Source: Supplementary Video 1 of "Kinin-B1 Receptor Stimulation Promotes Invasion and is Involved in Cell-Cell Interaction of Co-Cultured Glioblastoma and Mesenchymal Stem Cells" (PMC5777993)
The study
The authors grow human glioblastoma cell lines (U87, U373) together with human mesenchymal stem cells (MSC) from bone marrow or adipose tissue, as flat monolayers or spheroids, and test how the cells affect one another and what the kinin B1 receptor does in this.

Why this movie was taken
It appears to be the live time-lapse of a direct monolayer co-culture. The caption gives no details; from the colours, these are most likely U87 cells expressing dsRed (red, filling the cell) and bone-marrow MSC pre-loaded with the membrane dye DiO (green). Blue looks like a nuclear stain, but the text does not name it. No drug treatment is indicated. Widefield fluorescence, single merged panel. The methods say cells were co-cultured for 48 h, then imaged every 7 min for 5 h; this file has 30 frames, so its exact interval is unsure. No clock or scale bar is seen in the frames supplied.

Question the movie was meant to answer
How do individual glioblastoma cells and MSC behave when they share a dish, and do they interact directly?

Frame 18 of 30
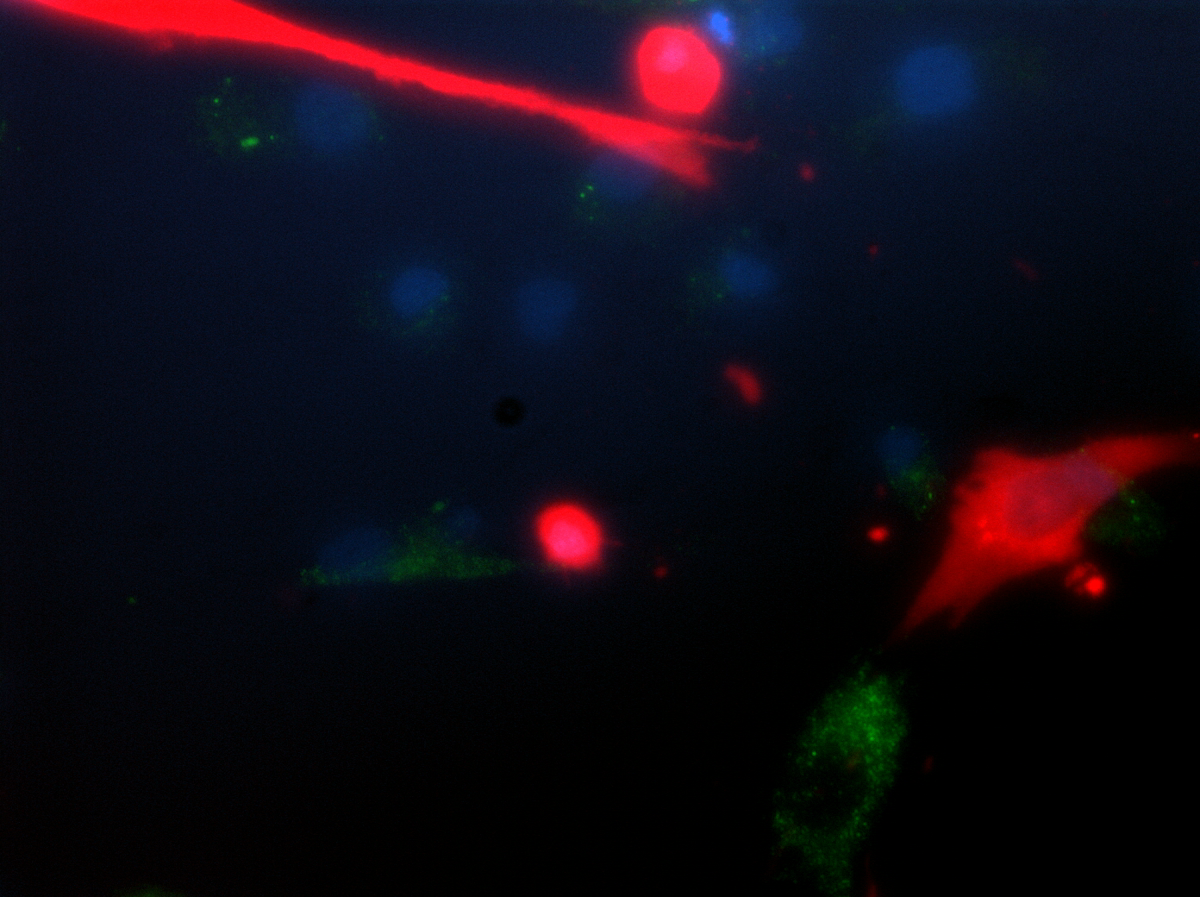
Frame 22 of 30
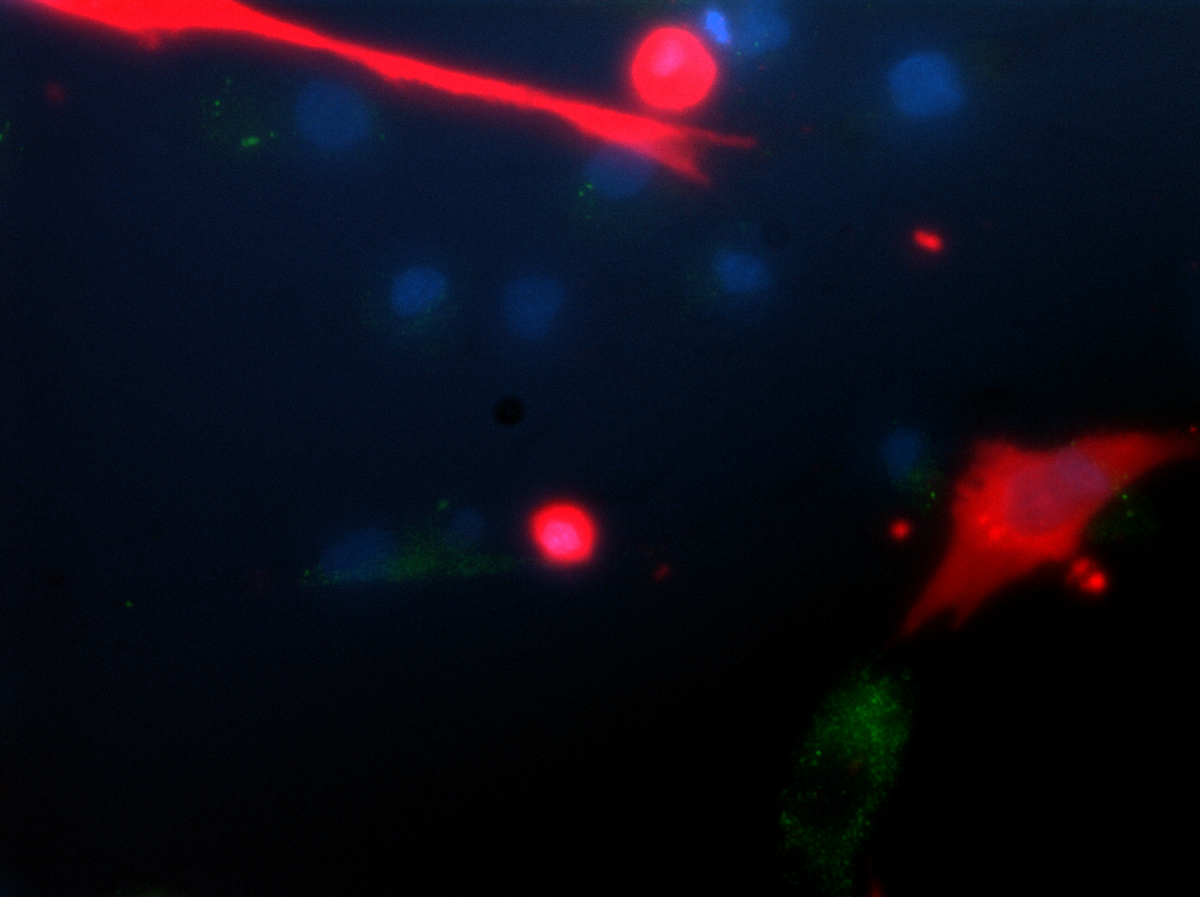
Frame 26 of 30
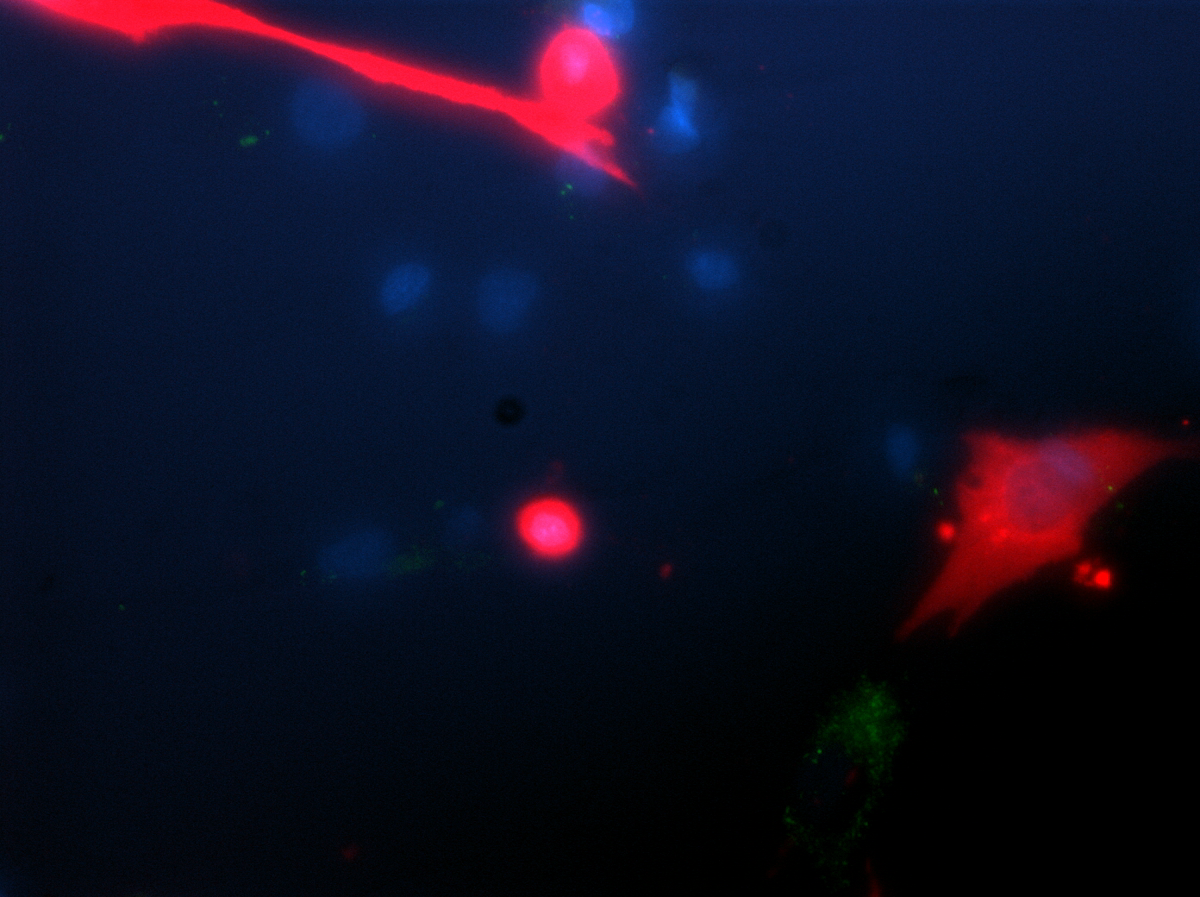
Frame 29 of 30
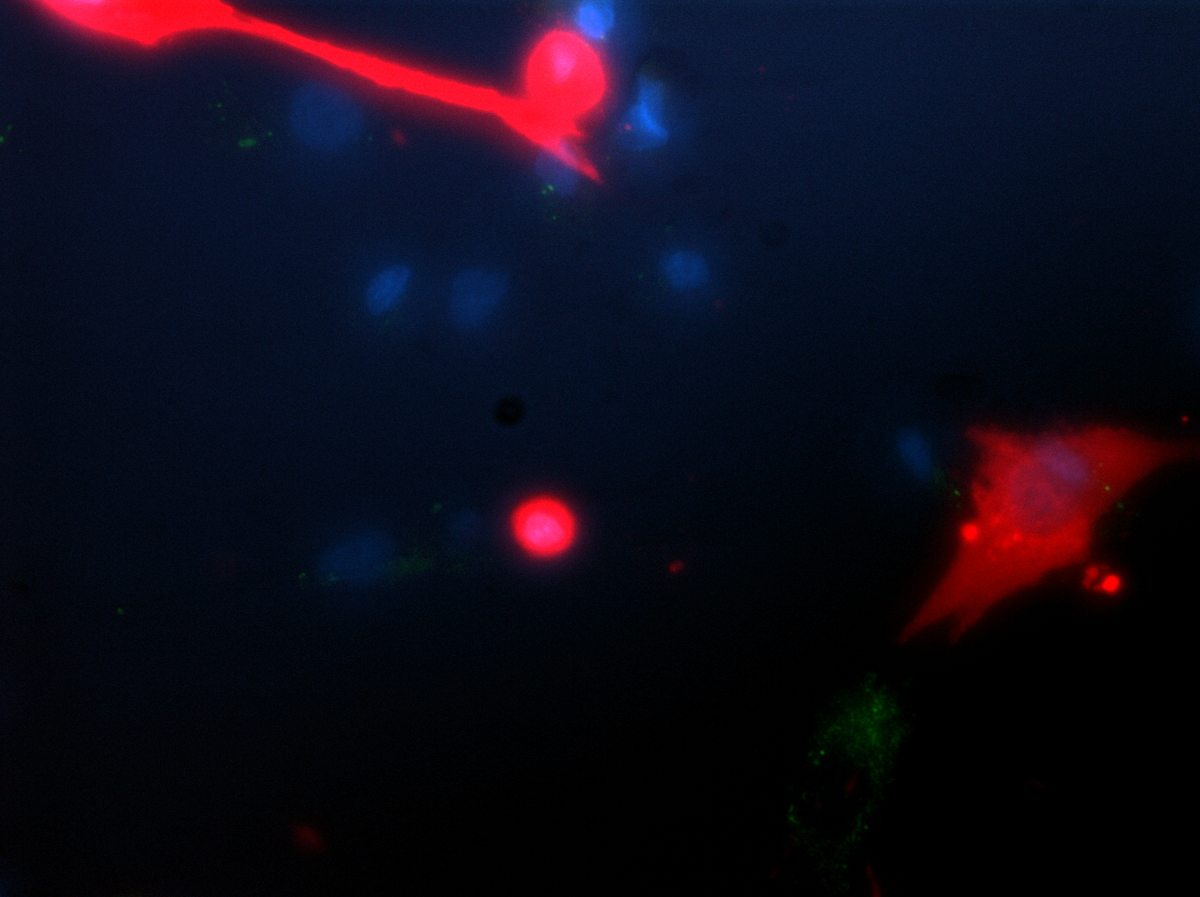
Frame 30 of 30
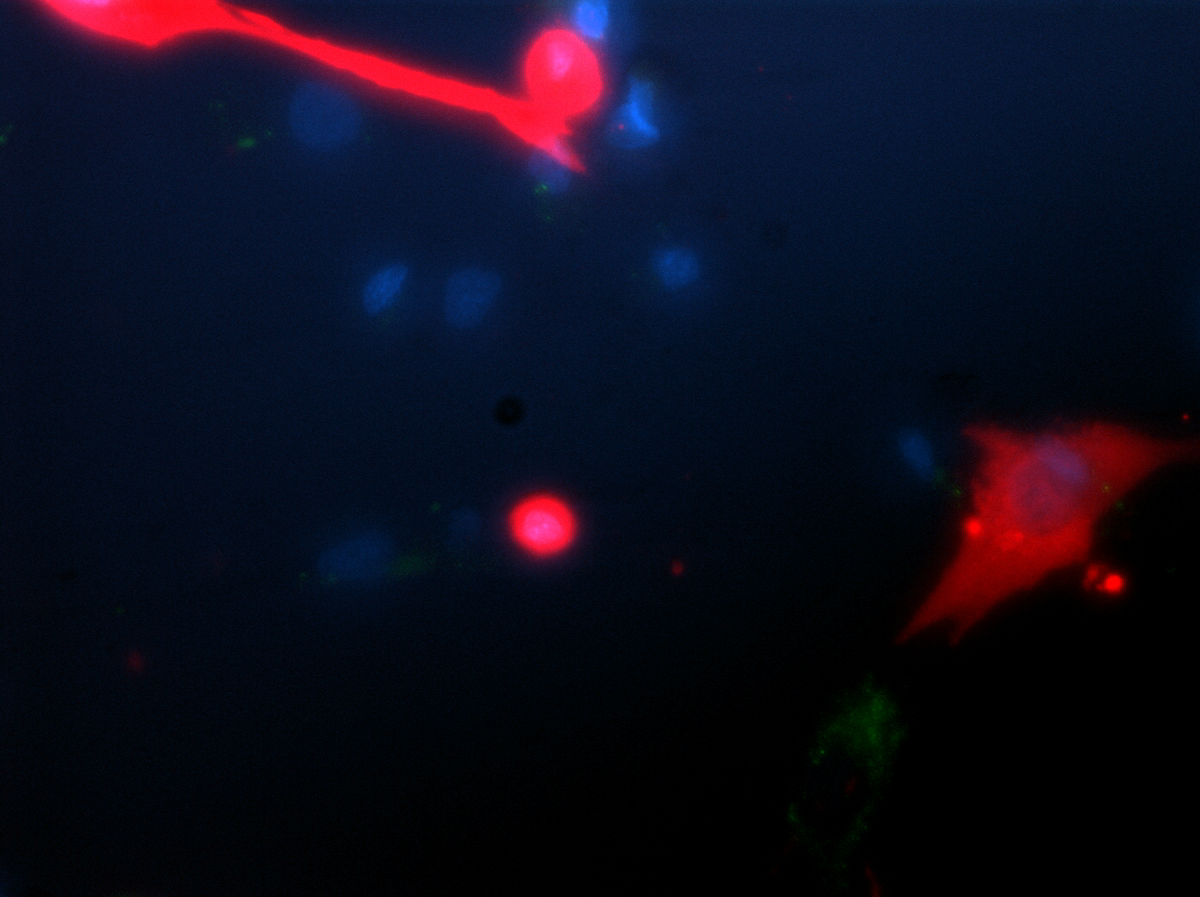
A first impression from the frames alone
A small DsRed speck left near the retracting tumour tine then travels with the DiO-bearing cell. In the frames, the upper tine of the tumour process shortens sharply between frames 22 and 23, and a small DsRed speck is then visible beyond its new tip. From frame 24 to 30 the speck keeps station next to the folded nucleus while both move toward the tumour group, with their spacing changing little. Floating debris elsewhere in the movie appears for one frame and is gone. Inference: the tine tip may have torn off and remained stuck to, or been taken up by, the neighbouring presumed MSC. That would be direct transfer of tumour material by breakage during contraction. The simpler reading is a remnant attached to shared matrix or to a retraction fibre. The earlier notes do not describe it.

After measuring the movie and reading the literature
Red speck was there before the tip retracted
The small red speck beside the stem cell was not torn off the tumour cell's forked tip when it snapped back: it had been lying there for nine frames, where a second tumour cell had pulled away while rounding up, and afterwards this one speck mostly moved with the tumour tip rather than with the stem cell's nucleus.

What cannot be settled comes first. This is one speck in one movie, in widefield, without a membrane marker; nothing here can show whether it is inside, on or beside the stem cell. No thread to the tumour is clear after the snap, and the speck does not follow the cell that seems to have left it.

The first reader saw a red speck appear as the upper tine of a forked tumour process shortened between frames 22 and 23, and suggested that the tip had torn off and then travelled with the neighbouring DiO-bearing cell.

Timing rules out the tear. The speck is present in 9 of 9 frames from 14 to 22, about 40-60 px beyond the tine and nearly still.

Source. It lies where a second, wedge-shaped tumour cell had its tip in frames 8-11. That cell rounds up in frames 13-16. A faint thread runs from the tumour side to the speck in 6 of 6 frames 17-22, above the level found at empty places; no such thread runs toward the nucleus. This is the usual look of a retraction fibre with a bead. Similar remnants lie beside another rounding cell here, though not beside one in video 2.

Motion. At the snap the nucleus moves about 158 px, the tine 78 and the speck 88, while 2 of 2 nearby red dots stay put. So the stage did not jump and the speck came off its site. From frame 24 to 30 it moves (-64,-17) px, the upper tine (-65,-14), the nucleus (-83,-3). Relative motion has an RMS of 2.3 px against the tine and 7.7-8.3 against the nucleus, and holds in 25 shifted boxes. But interval by interval the tine fits better in only 4 of 6; the nucleus fits better in one and one is a tie, both in the last three frames. The speck-to-nucleus distance falls from 53 to 20 px, then is nearly steady. The motion therefore favours the tumour side, at about 65%, and leaves a thin MSC edge as a real rival, at about 20%.

Known. Retraction fibres and migrasomes are published for U87 cells, uptake by neighbours is reviewed, and MSC migrasomes with uptake by leukaemic cells are reported. All six source figures were viewed; the paper infers vesicle transfer from double-stained cells and nothing found describes this event.

Verdict: the speck and the snap are real, the torn-tip transfer is not supported, and what is left is an ordinary remnant of low interest. The mechanism that carries it is untested.

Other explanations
(a) Upper tine tip torn off at 22->23 (first reader): the speck and the gap are there in 9 of 9 frames before. About 3%. (b) Stuck to or taken up by the MSC and moving with it: for, it left the substrate as the MSC recoiled, its snap step exceeds the tine's, it ends about 20 px from the nuclear centroid within the blurred nuclear glow, and 2 of 6 later intervals fit the nucleus as well or better; against, net motion and direction fit the tine (speck y -17, tine -14, nucleus -3), and a halfway model between tine and nucleus (RMS 4.5) is worse than the tine alone (2.3). The nucleus is only a proxy for the MSC edge, so adhesion to a thin MSC process is not excluded. About 20%; actual uptake within the film about 5%. (c) Substrate-fixed remnant: fits frames 14-22; fails after, since it moved 88 px while 2 of 2 dots did not. (d) Drifting debris: about 3%; debris in this film drifts on and vanishes. (e) Stage drift, splice or repeated frame: about 1%; dots A and B fixed, frame differences never zero. (f) A different speck after the jump: about 5%; a faint residue (amplitude 3-12) remains at the old site. Rounding and contraction in both movies may reflect light or dye stress (inference, untested).

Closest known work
Nearest: PMC10826056 (opened, passages): U87MG and LN229 glioblastoma cells form retraction fibres with migrasomes, live imaged with EGFP-CD9. Same cell line and kind of structure; differs in having markers, and no MSC neighbour or pulled bead appears in the passages read. PMC9923195-type general statements come from PMC9023195 (opened, passages): review, vesicles grow at fibre tips, fibres break, neighbours can take vesicles up; uptake is not shown here. PMC9926842 (opened, passages): MSC make migrasomes, also after membrane retraction, and these detach from the substrate; leukaemic cells take them up. Opposite direction to the one proposed here. PMC5777993 (source, opened): vesicle transfer from double staining only. Search results only, not opened: PMC9950420, PMC4910015. Left as new: one unmarked glioblastoma remnant that leaves its site when neighbouring cells recoil.

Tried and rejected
Red-threshold blob list lost the speck in tumour glare; replaced by local peaks and Gaussian fits. In a check the backward track in frames 1-13 follows the wedge cell's edge and is not used. Fits in 15 and 20-23 are broad where thread and bead merge, so only amplitude is used: it rises 9 -> 30 (14-22) -> 83-96 (27-30, except 80 in 28) while dot A stays 28-38; height change, compaction or glare could explain part, so growth is not claimed. Tine tracking from frame 23 was upset by the large shape change and restarted at 24. Checks run for this version: shifted boxes with the speck masked (held), interval-by-interval count (4 of 6, weaker than the RMS suggests), halfway model (worse than tine), thread test with empty-place null (held before the snap, not clear after). No pulled bead found in video 2.

